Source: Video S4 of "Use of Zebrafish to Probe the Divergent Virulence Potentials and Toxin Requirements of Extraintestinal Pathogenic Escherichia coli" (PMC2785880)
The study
The authors use zebrafish embryos as hosts for extraintestinal pathogenic E. coli (ExPEC) and related strains. They inject bacteria at 48 h post fertilization into either the pericardial cavity (the fluid-filled sac around the heart, a localized infection) or the blood (a systemic infection), and compare strains, toxin mutants and host defenses.

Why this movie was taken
It follows infection after injection of CFT073, a human pyelonephritis isolate, into the pericardial cavity (PC on the opening title card). The bacteria carry pGEN-GFP(LVA), which constitutively makes a destabilized GFP (half-life about 40 min), so green marks bacteria that were recently viable and translationally active. It is an edited series of clips, with text cards, at 6, 12 and 24 h post-inoculation (hpi), not one continuous time-lapse. Live videos were taken with a camera on a stereomicroscope; fluorescence views appear, and transmitted or oblique-light views may also appear, as in the companion uninfected-control video. The dose for this movie, frame interval and scale are not given.

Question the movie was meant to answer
What do the pericardial cavity and heart region look like at each time point, and where, and in what amount, is bacterial GFP signal seen?

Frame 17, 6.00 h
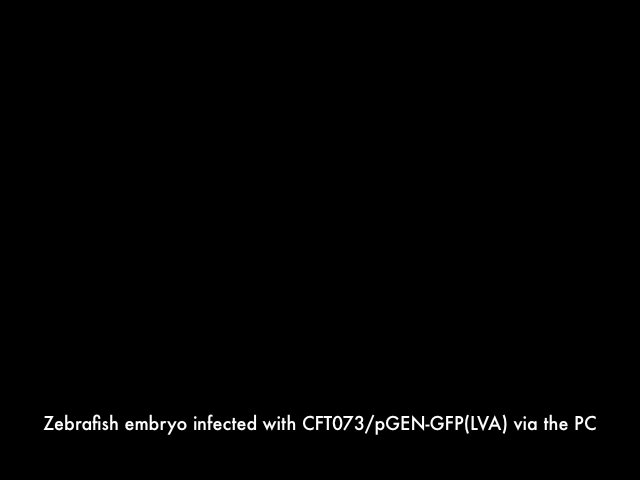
The system is a zebrafish embryo about two days old whose pericardial cavity has been seeded with CFT073, a human kidney-infection isolate of E. coli. At this age, a two-chambered heart already drives the circulation, beating inside a thin-walled, fluid-filled sac. The sac lies just in front of the yolk and is separate from the bloodstream, so bacteria placed there begin as a localized infection. The host must rely on innate defenses: macrophages and neutrophils can engulf bacteria, but adaptive immunity has not yet developed. CFT073 is known from other work to scavenge iron and secrete toxins such as alpha-hemolysin, which could help it multiply and damage nearby host cells.

The GFP reporter carries an LVA tag that marks it for bacterial proteases, so signal persists only where bacteria have recently been making protein. The 6, 12 and 24 hpi clips will therefore ask whether live bacteria are cleared, held in the sac or expanding beyond it, and whether the heart keeps beating and the sac swells.

The infection's present state cannot be judged, because this frame is only the title card naming the strain and route. Its darkness is not evidence that bacterial GFP is absent.

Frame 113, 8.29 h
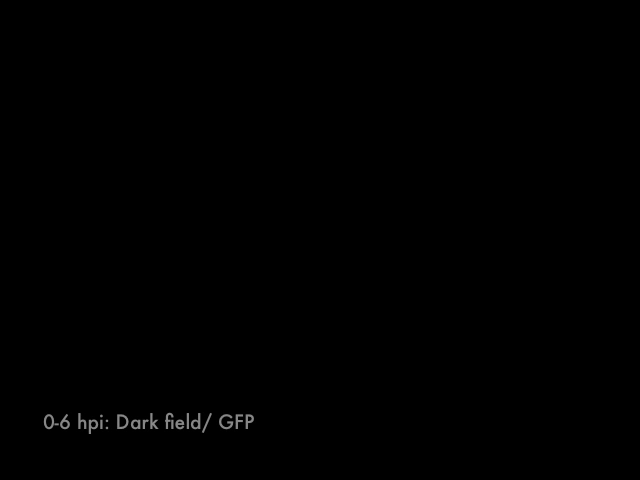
The embryo and its bacteria are still out of view, so nothing can yet be said about growth, clearance or heartbeat. The new card places the coming clip at 0-6 hpi, before the 8.29 h label, so the first clip represents an early window rather than strictly the 6 h point given in my earlier note.

This window is when the inoculum either establishes itself or is contained. Six hours is about nine half-lives of GFP(LVA), so GFP made before injection would fall to roughly 0.2% if synthesis stopped while degradation continued. Clear signal late in the window would therefore mean that bacteria are still making protein in the host. Weak signal would be ambiguous: phagocytes may have killed the bacteria, or too few may be present to detect. The card promises dark-field light, in which tissues scatter light and show the heart and sac, alongside GFP to locate the bacteria.

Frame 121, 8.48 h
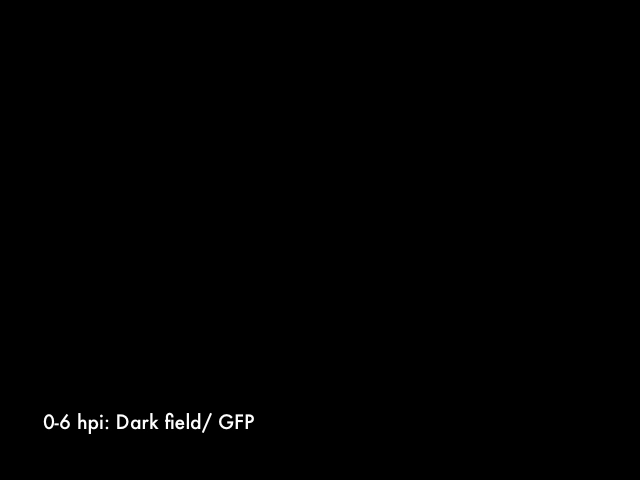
The embryo and its bacteria show no change over this interval, because only the 0-6 hpi card is on view as its text brightens to full strength. That brightening is an editing fade and reports nothing about bacterial GFP, heartbeat or the state of the pericardial sac.

The card gives a range rather than a single time, which limits how the coming clip can be read. If the embryo was filmed soon after injection, much of any GFP could have been made in culture and would mainly show where the inoculum was placed. Only signal filmed several half-lives later would show that CFT073 is still making protein inside the host, and even that would not by itself distinguish growth from survival.

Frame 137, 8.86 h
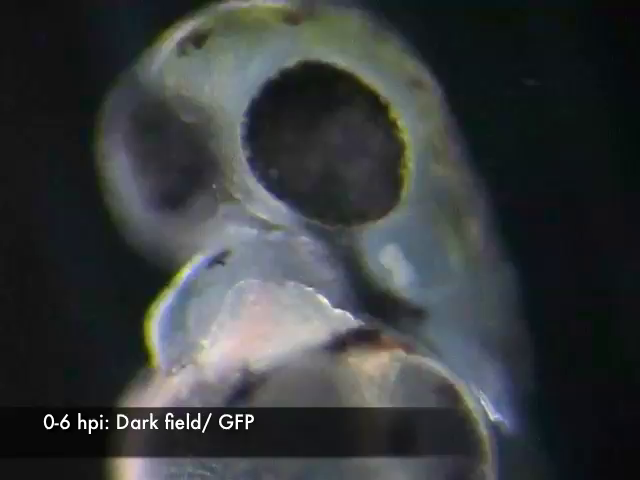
The embryo is still structurally intact early in the infection: its head, pigmented eyes and yolk keep clear outlines, with no sign of widespread tissue breakdown. Within the pericardial sac, the front part is translucent, but a pale dome with a scalloped rear edge covers the yolk side. An uninfected embryo filmed the same way (Video S3) has dark, clear fluid and sharp heart contours there, so the pallor may be early turbidity from the inoculum or exudate, though a different viewing angle could also bring pale tissue behind the sac into view. The pinkish patch within the dome is probably haemoglobin-bearing blood in the heart, and one still cannot show whether the heart is beating.

The sac bulges from the ventral surface much as it does in the uninfected embryo, so the bulge is probably normal anatomy rather than clear oedema.

No distinct bacterial GFP can be identified. The tinted rim of the sac resembles edges on the eye and head, and the uninfected sac has the same rim, so it is scattered light rather than bacteria lining the wall. Under this illumination a small or dim population could be missed, so CFT073 cannot be called cleared.

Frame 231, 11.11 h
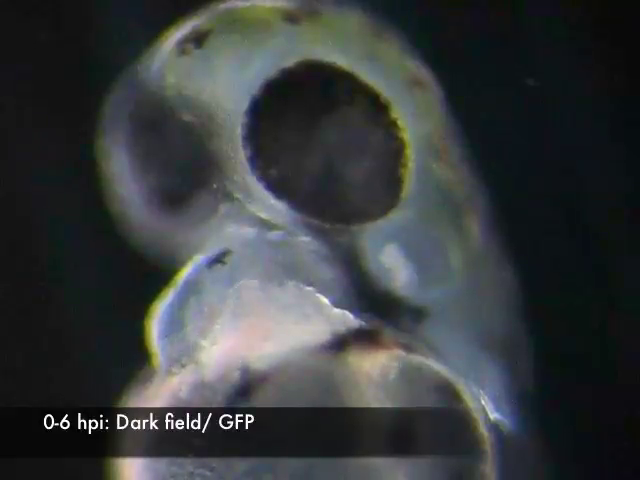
The heart is beating regularly and moving blood early in the infection. The haemoglobin tint swings between two neighbouring places, the yolk-side dome and a rounded chamber outlined against the front wall, each strengthening as the other fades. About six full cycles pass, one every 16 frames, while the eyes, pericardial wall and yolk hold still. This alternation is what two chambers filling in turn would give. The yolk-side one is probably the atrium, because venous blood arrives over the yolk, and the front one the ventricle, though neither is labelled. An uninfected embryo (Video S3) shows the same alternation every 15-16 frames, so if both films run at the same frame rate, infection has not yet slowed this heart. The scalloped edge of the pale dome stays fixed, so it is probably a boundary of the sac or yolk rather than a contracting heart wall.

The sac does not visibly swell, and its wall pigment cell keeps its position. Six heartbeats mean live video lasting seconds, despite labels spanning over two hours, so it is weak evidence against slow oedema. CFT073 still gives no GFP signal distinguishable from scattered light, leaving bacterial number and growth unresolved.

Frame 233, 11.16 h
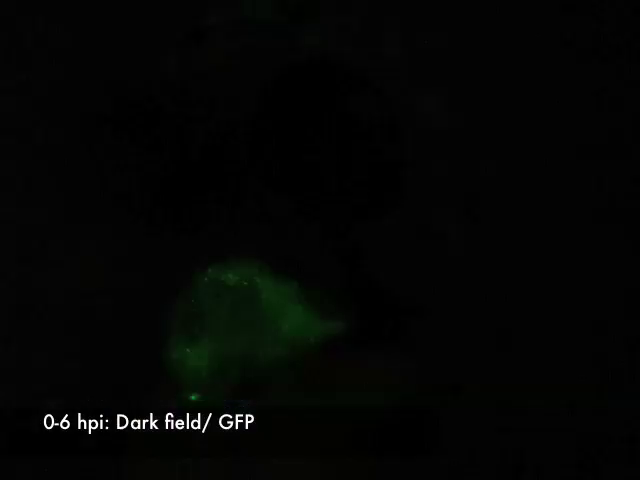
CFT073 is present in the pericardial cavity and was recently making protein, and its GFP appears largely confined there. With the dark-field view replaced by fluorescence, a haze fills much of the sac between head and yolk and tapers toward the back of the cavity, while the head, eyes and visible yolk stay dark. That fits a localized infection, though a few bacteria elsewhere could go undetected. The sudden appearance reflects the change of view, not growth, and shows that the earlier lack of visible GFP was a detection limit. The haze reaches back to about the scalloped edge of the pale dome, so that edge probably marks the rear limit of the cavity and the dome lies in line with it.

The haze is probably many unresolved or out-of-focus bacteria. An uninfected embryo viewed for GFP (Video S3) shows no such glow in its sac, so tissue autofluorescence probably adds little, although exposure may differ. Brighter specks near the upper sac boundary and a stronger focus beside the yolk could be bacterial clumps or bacteria packed inside phagocytes; host cells are unlabelled. GFP is dimmest just inside the front wall, where the blood-tinted chamber filled in dark field, so the heart probably displaces or masks bacteria. Within 0-6 hpi, this signal cannot separate inoculum from multiplication.

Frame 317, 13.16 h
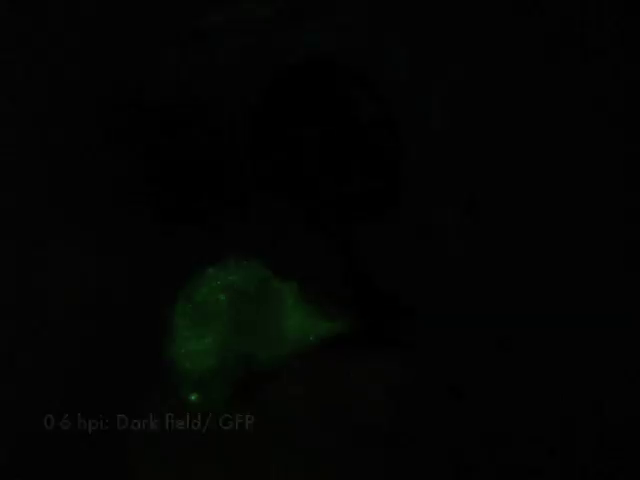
The beating heart is stirring CFT073 through the pericardial fluid, so much of this population is probably suspended rather than attached. A bacteria-poor gap opens against the front wall and then in mid-cavity, over and over: about five full cycles pass, one roughly every 16 frames, the same rhythm as the blood tint in dark field. That match ties the displacement to the heartbeat. GFP over the front region rises and falls nearly twofold (about 20 to 36 brightness units), with the middle changing in the opposite sense, while the sac's outline holds, as expected if chambers change volume inside a closed cavity and push bacteria-laden fluid around them. The front gap opens abruptly and closes more slowly, which would suit a ventricle filled quickly by atrial contraction, though the chambers are not labelled.

Specks rearrange from frame to frame and are hard to follow individually. Bacterial swimming could add to their movement. The bright focus beside the yolk stays put through every beat, so it is probably an adherent clump, bacteria inside an anchored phagocyte, or material at the injection site.

GFP remains confined to the sac with no overall gain. Over a few heartbeats of live video, the change is redistribution and says nothing about growth.

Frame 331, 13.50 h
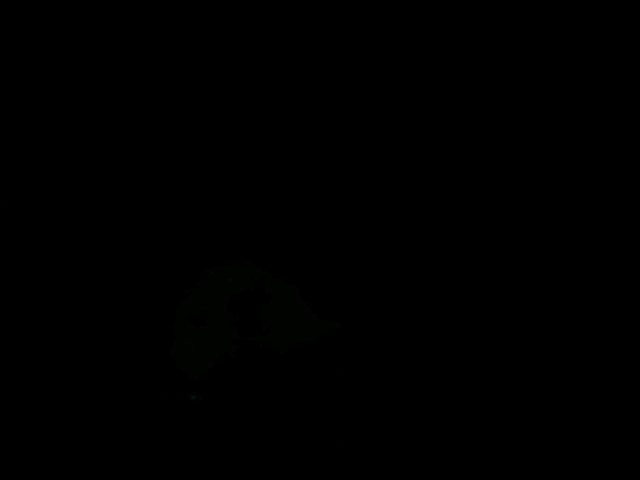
The heart is still displacing suspended CFT073 as this clip ends, completing about one more beat. The bacteria-poor region first lies mid-cavity, with haze and specks along the front wall. It then opens abruptly against that wall while haze returns to the middle, and the last, faint view again shows a central gap with GFP on both sides. This is the same back-and-forth, at the same pace, as the earlier cycles inside a steady sac outline. The two positions are probably ventricle at the front and atrium behind it, filling in turn, but the chambers are not labelled.

The focus beside the yolk again stays put, favouring attached or trapped bacteria over free-floating ones.

The final loss of GFP is an editing fade, not killing or reporter decay: haze and focus dim together within moments of video. At the close of the 0-6 hpi clip, CFT073 remains detectable mainly in the pericardial cavity, with no evident spread and growth still unresolved.

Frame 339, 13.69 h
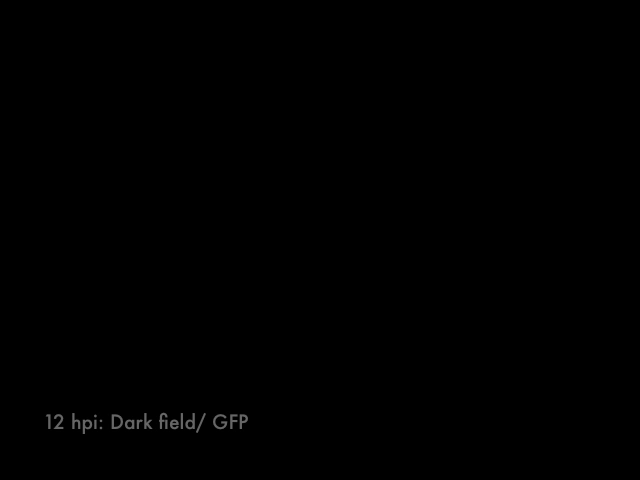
The embryo and CFT073 are out of view again, so nothing about growth, clearance or heartbeat can be read. The card moves the series to 12 hpi, which overrides the 13.69 h label, and the lost GFP is still the editing fade rather than bacterial death.

The jump gives the reporter more meaning. Twelve hours is about 18 half-lives of GFP(LVA), enough for protein made before injection to fall to a few parts per million if degradation continued. Clear bacterial GFP in the next clip would therefore show that CFT073 is still making protein in the host, which the 0-6 hpi range could not guarantee. A much brighter or wider signal would favour multiplication outpacing the phagocytes, but only if the exposure matches, and the card does not say whether the same embryo was filmed. Dark-field views should also show whether the heart still moves blood and whether the sac has swollen.

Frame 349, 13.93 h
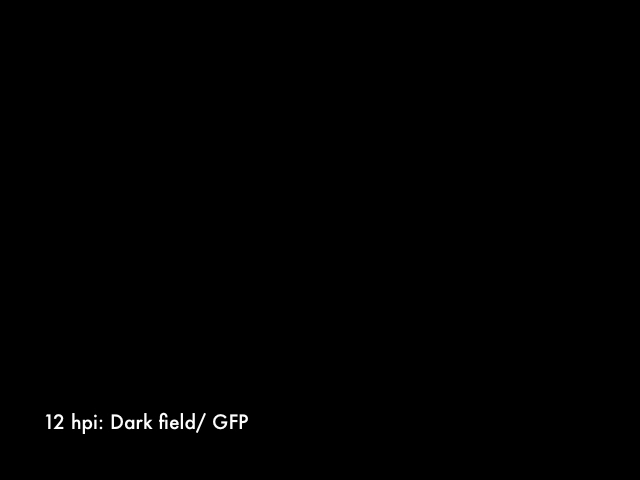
The embryo and CFT073 show no change over this interval, because only the 12 hpi card is on view as its text brightens to full strength. That is an editing fade, so it reports nothing about bacterial number, heartbeat or sac swelling.

Two properties of the reporter limit how the next clip can be read. Degradation of LVA-tagged GFP depends on energy-requiring bacterial proteases, so a bacterium killed abruptly could stop making GFP and also stop destroying it. Some glow could then outlast death until the cell leaks or a phagocyte digests it, and my previous note's claim that clear GFP would show continued protein synthesis is safest for strong, widespread signal. Conversely, GFP needs oxygen to become fluorescent, so a crowded population could look dimmer than its numbers warrant. Whether either effect matters in this sac is unknown.

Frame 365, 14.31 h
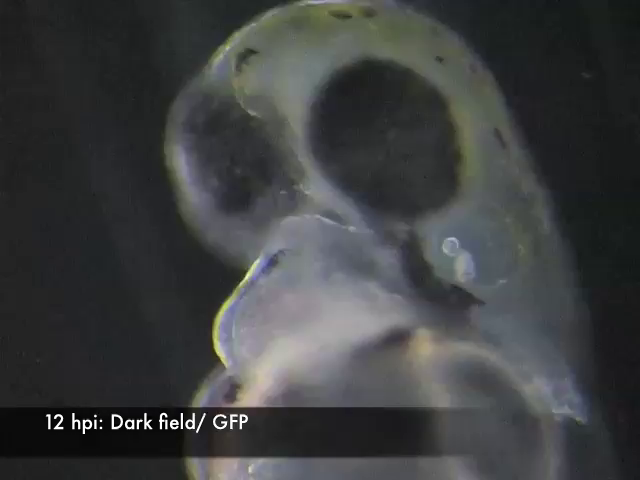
By 12 hpi the embryo is still structurally intact around the infected cavity. The head, eyes and yolk keep clear outlines, and the inner ear still holds its otoliths, so there is no sign of widespread tissue breakdown.

The pericardial fluid, however, looks turbid. A pale haze covers the yolk side and reaches forward enough to blur the front chamber, whose rounded outline could be seen in the first clip. An uninfected embryo in nearly the same pose (Video S3) has a dark, clear cavity with sharp chamber borders, which makes yolk behind the sac or viewing angle a weaker explanation. Multiplying CFT073, recruited phagocytes or protein-rich exudate could each scatter light this way. Whether turbidity has grown since the first clip is less sure, because that sac already held a pale dome and the light and possibly the embryo differ. A faint pinkish area toward the front wall is probably blood in the heart. Its weakness could mean poor filling, masking by the haze or simply one phase of the beat, and a single view cannot show beating.

The wall bulges ventrally without obvious gross swelling. Its bright edge is coloured by optical fringing, as in the uninfected embryo, so it is not evidence of bacterial GFP; the first clip showed that this lighting can hide a substantial population.

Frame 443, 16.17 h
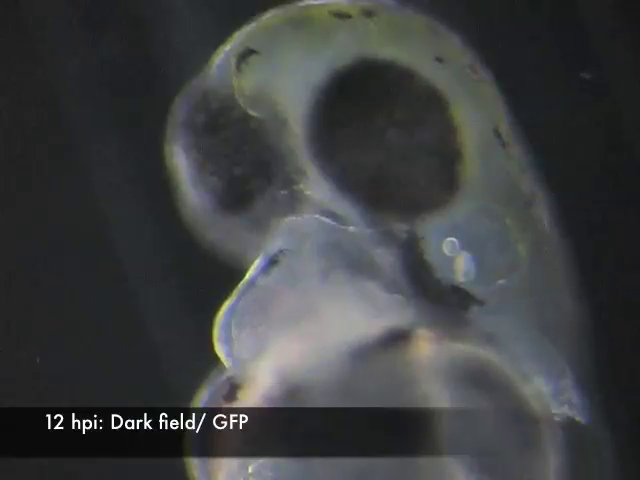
At 12 hpi the heart is still beating and moving red cells inside the infected sac. The faint haemoglobin tint alternates between the front wall and a region nearer the yolk and middle for about five cycles, one every 15 or so frames, while the eyes, otoliths and sac wall hold still. That is the same pace as in the first clip and in an uninfected embryo (Video S3), so if frame rates match, infection has not slowed the beat. The alternation fits blood passing between atrium and ventricle, although their borders remain blurred and output cannot be read. The tint swings less strongly than in the first clip. Masking by the haze, less blood per beat, or a different embryo or light could each explain that.

The milky haze on the yolk side stays in place as the tint shifts, so it does not come from the blood. It could be settled bacteria, host cells or exudate, with some yolk behind the sac. The sac does not visibly swell over what is seconds of video, and CFT073's number remains unknown until the GFP view.

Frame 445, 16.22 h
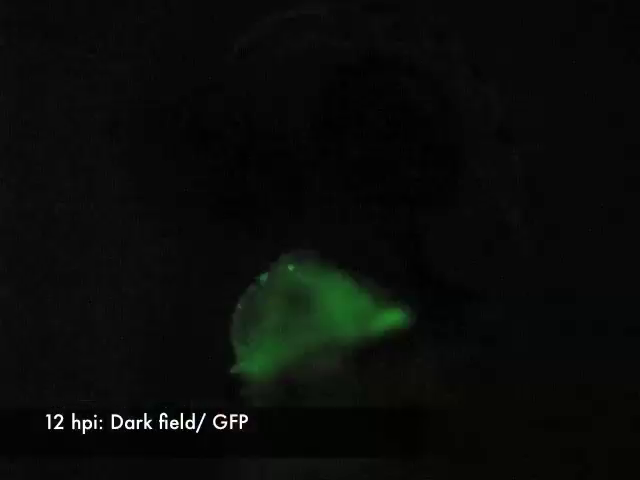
CFT073 is still alive and making protein at 12 hpi. GFP spreads as a broad, nearly continuous haze through the pericardial cavity, and GFP left from the inoculum should have decayed long ago. The haze appears denser and more even than in the first clip, which favours multiplication outpacing the phagocytes, but unknown exposure and possibly a different embryo keep this short of proof.

The bacteria remain largely confined, with head, eyes and visible yolk dark. Their front limit lies just inside the skin, near the inner contour seen in dark field, so the pericardial lining is probably still holding them. GFP is strongest in the rear recess and toward the yolk-side corners, perhaps because bacteria settle or pack there, or because the heart takes up less depth. The dim patch toward the front probably marks the heart.

GFP partly overlaps the milky haze, so bacteria may contribute to it, alongside yolk, exudate or host cells. The sudden appearance is only the change of view.

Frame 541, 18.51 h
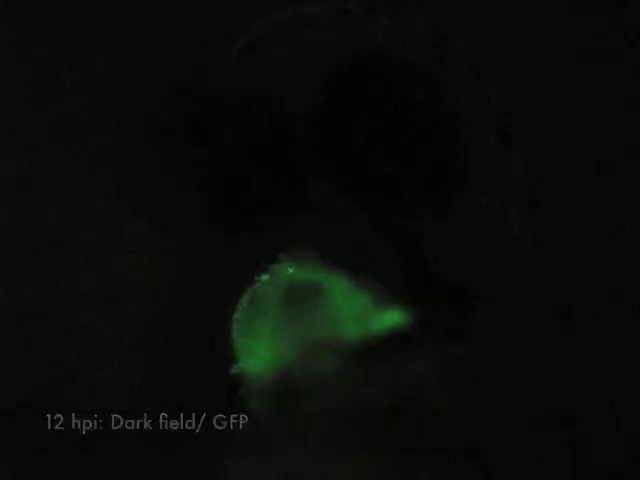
The heart is beating at 12 hpi and pushing CFT073 around the pericardial fluid, so many bacteria remain suspended. A bacteria-poor area just inside the front wall and another in mid-cavity take turns opening and closing through more than six full cycles, one about every 15 frames, matching the blood tint in dark field and slightly quicker than at 0-6 hpi. GFP over the front region swings from about 48 to 70 brightness units each beat while the middle does the opposite. The front and middle gaps are therefore probably ventricle and atrium at different filling phases, though neither is labelled. The repetition rules out a slow drift in heart position or fluid as the explanation.

Specks along the sac wall largely keep their places through every beat, favouring attached clumps, bacteria inside phagocytes or light-scattering wall cells. The rear recess stays bright and the sac outline holds, with no evident spread into head or yolk. GFP returns to the same levels on each beat without an overall gain, so these moments show mixing rather than growth.

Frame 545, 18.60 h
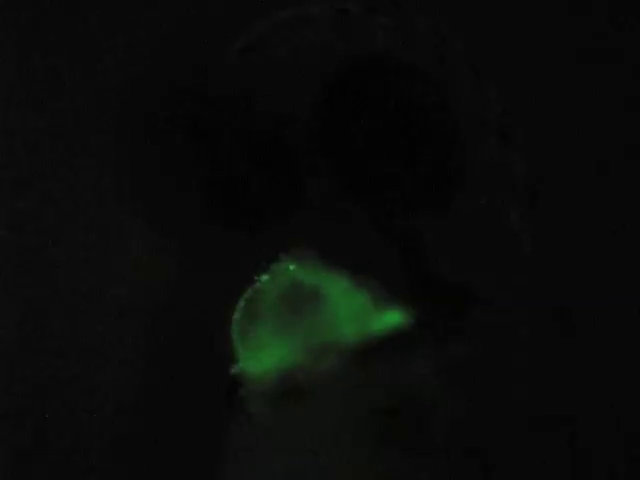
The heart begins another beat at 12 hpi, driving CFT073 away from the front of the sac as in the cycles before. A bacteria-poor area reopens just inside the front wall while the gap in the middle shrinks and GFP fills in on its yolk side. The change takes only a few successive frames, the fast phase of a cycle that lasts about 15. The front chamber is probably filling as the middle one empties, as expected if atrial contraction fills the ventricle, but the chambers are unlabelled.

The front haze thins as GFP gathers along the yolk border, as expected for suspended bacteria pushed aside in a closed sac. Specks on the wall and the bright rear recess hold still, so those bacteria are probably attached, trapped or beyond the heart's stirring. GFP stays within the sac with no clear overall gain, so this is mixing, not growth or killing.

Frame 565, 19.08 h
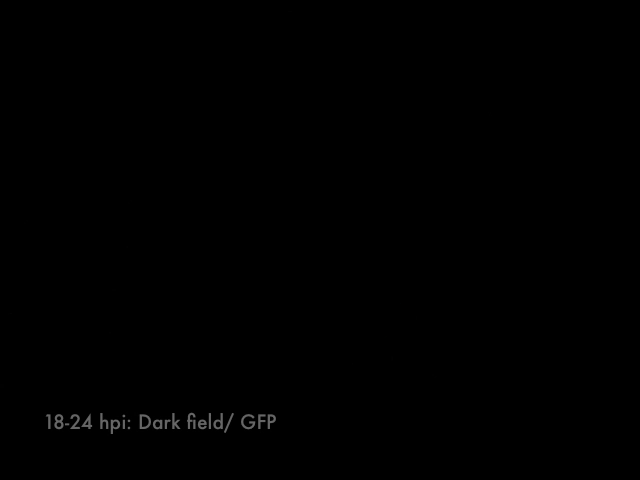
The heart is still beating as the 12 hpi clip ends, and CFT073 is still being pushed around it. The bacteria-poor area just inside the front wall first reaches its widest, then shrinks as haze returns there, while the middle gap widens and darkens. This is the slower half of the same repeating cycle: the middle chamber is probably refilling as the front one empties, though neither is labelled. The wall specks and rear recess keep their places, so those bacteria still look attached or trapped.

GFP then dims everywhere together, an editing fade rather than killing. The new card moves to 18-24 hpi, a broader window than the background's 24 hpi. That is 9-18 GFP(LVA) half-lives after the 12 hpi view, so strong signal next would mean continued bacterial protein synthesis, while the heart's state remains to be seen.

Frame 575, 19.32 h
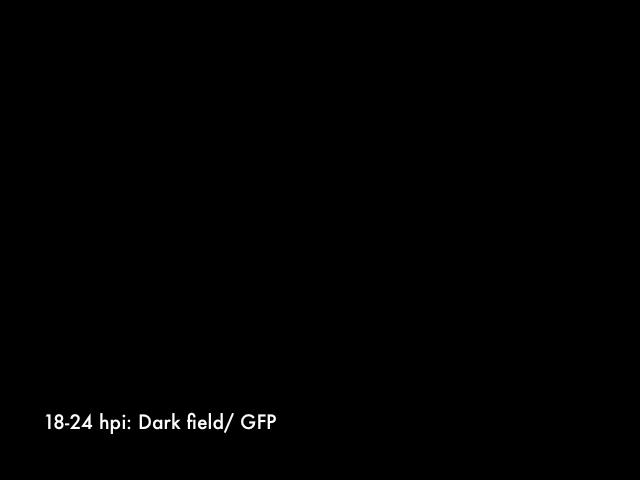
The embryo and CFT073 show no change over this interval, because only the 18-24 hpi card is on view as its text brightens to full strength. That editing fade reports nothing about bacterial number, heartbeat or sac swelling.

The range matters for the host as well as for the reporter. Injected at 48 h, an embryo at this stage is about 66-72 h old, so its heart, sac and yolk will have kept developing, and a changed shape alone would not show disease. A more telling sign of heart failure would be loss of the alternating blood tint and of the back-and-forth displacement of bacteria seen at 12 hpi. GFP in vessels, head or trunk would suggest escape from the sac, whereas GFP limited to it would mean containment still largely holds. Which of these CFT073 has caused cannot yet be seen.

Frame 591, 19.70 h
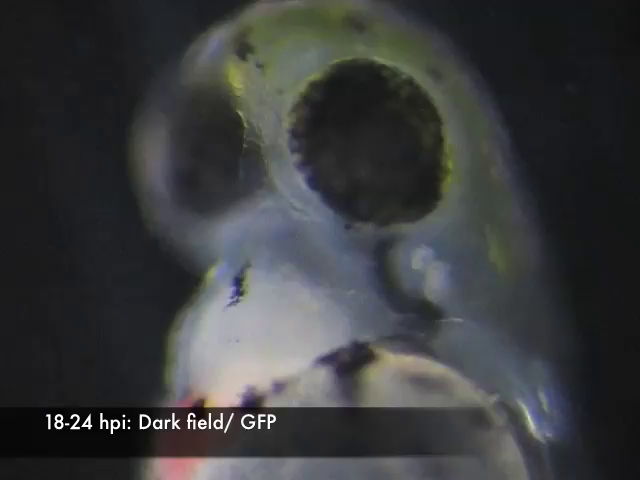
By 18-24 hpi the pericardial fluid has probably become a dense suspension. The sac, in which chamber tint and a front recess could still be made out at 12 hpi, is now almost uniformly opaque and white, and no heart contour shows through. The uninfected cavity is dark and clear (Video S3), so this strengthens the case for turbidity and makes yolk behind the sac a poor explanation for the whole of it. Multiplying CFT073 probably contributes, with recruited phagocytes, dead host cells or protein-rich exudate as other possible sources. Lighting or a different embryo could exaggerate the contrast.

Blood may be failing to pass through the heart. The haemoglobin tint is missing from most of the sac, while a patch lies along the front of the yolk, where venous blood returns to the heart. Some tint in that place is normal, since the uninfected embryo has it too, but this patch is nearly three times as strong. Pooling upstream of a weak or stopped heart would fit, yet a different pose or lighting could deepen the colour, opaque fluid could hide blood in the chambers, and a single view cannot show arrest.

The head, eyes and otoliths remain well defined, so gross damage outside the sac is not evident.

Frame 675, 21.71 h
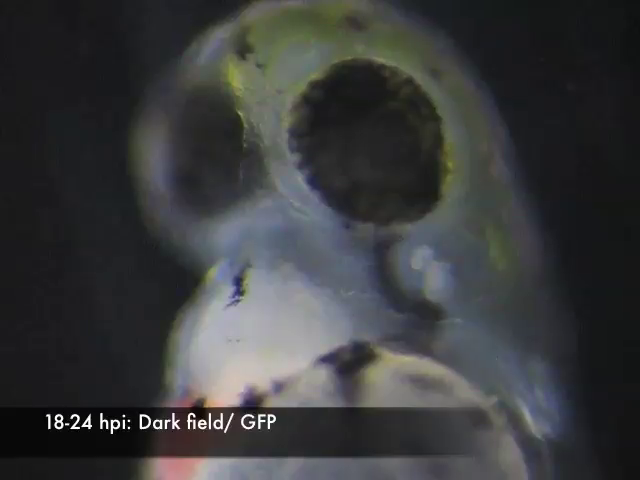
The heart is no longer visibly moving blood through the sac at 18-24 hpi. At the earlier pace this stretch of video would hold five beats, yet no alternation of haemoglobin tint and no moving chamber contour appears within the white sac. The blood-tinted patch at the front of the yolk also holds steady, whereas in the uninfected embryo (Video S3) the tint there rises and falls by about half with every beat. Blood standing still upstream of a stopped or very weak heart would look like this. Still, the pulse in dark field was already faint at 12 hpi, so a weak heart behind more opaque fluid could be missed, and arrest is not proven.

The turbidity also stays evenly spread, with no swirling. That fits weak stirring, but uniformly dense fluid would show little motion even if it were mixed.

The sac does not visibly swell, and the head, eyes and otoliths stay intact. The GFP view must show how much of the turbidity is CFT073, and any dark, shifting gaps there would argue for a heart still beating.

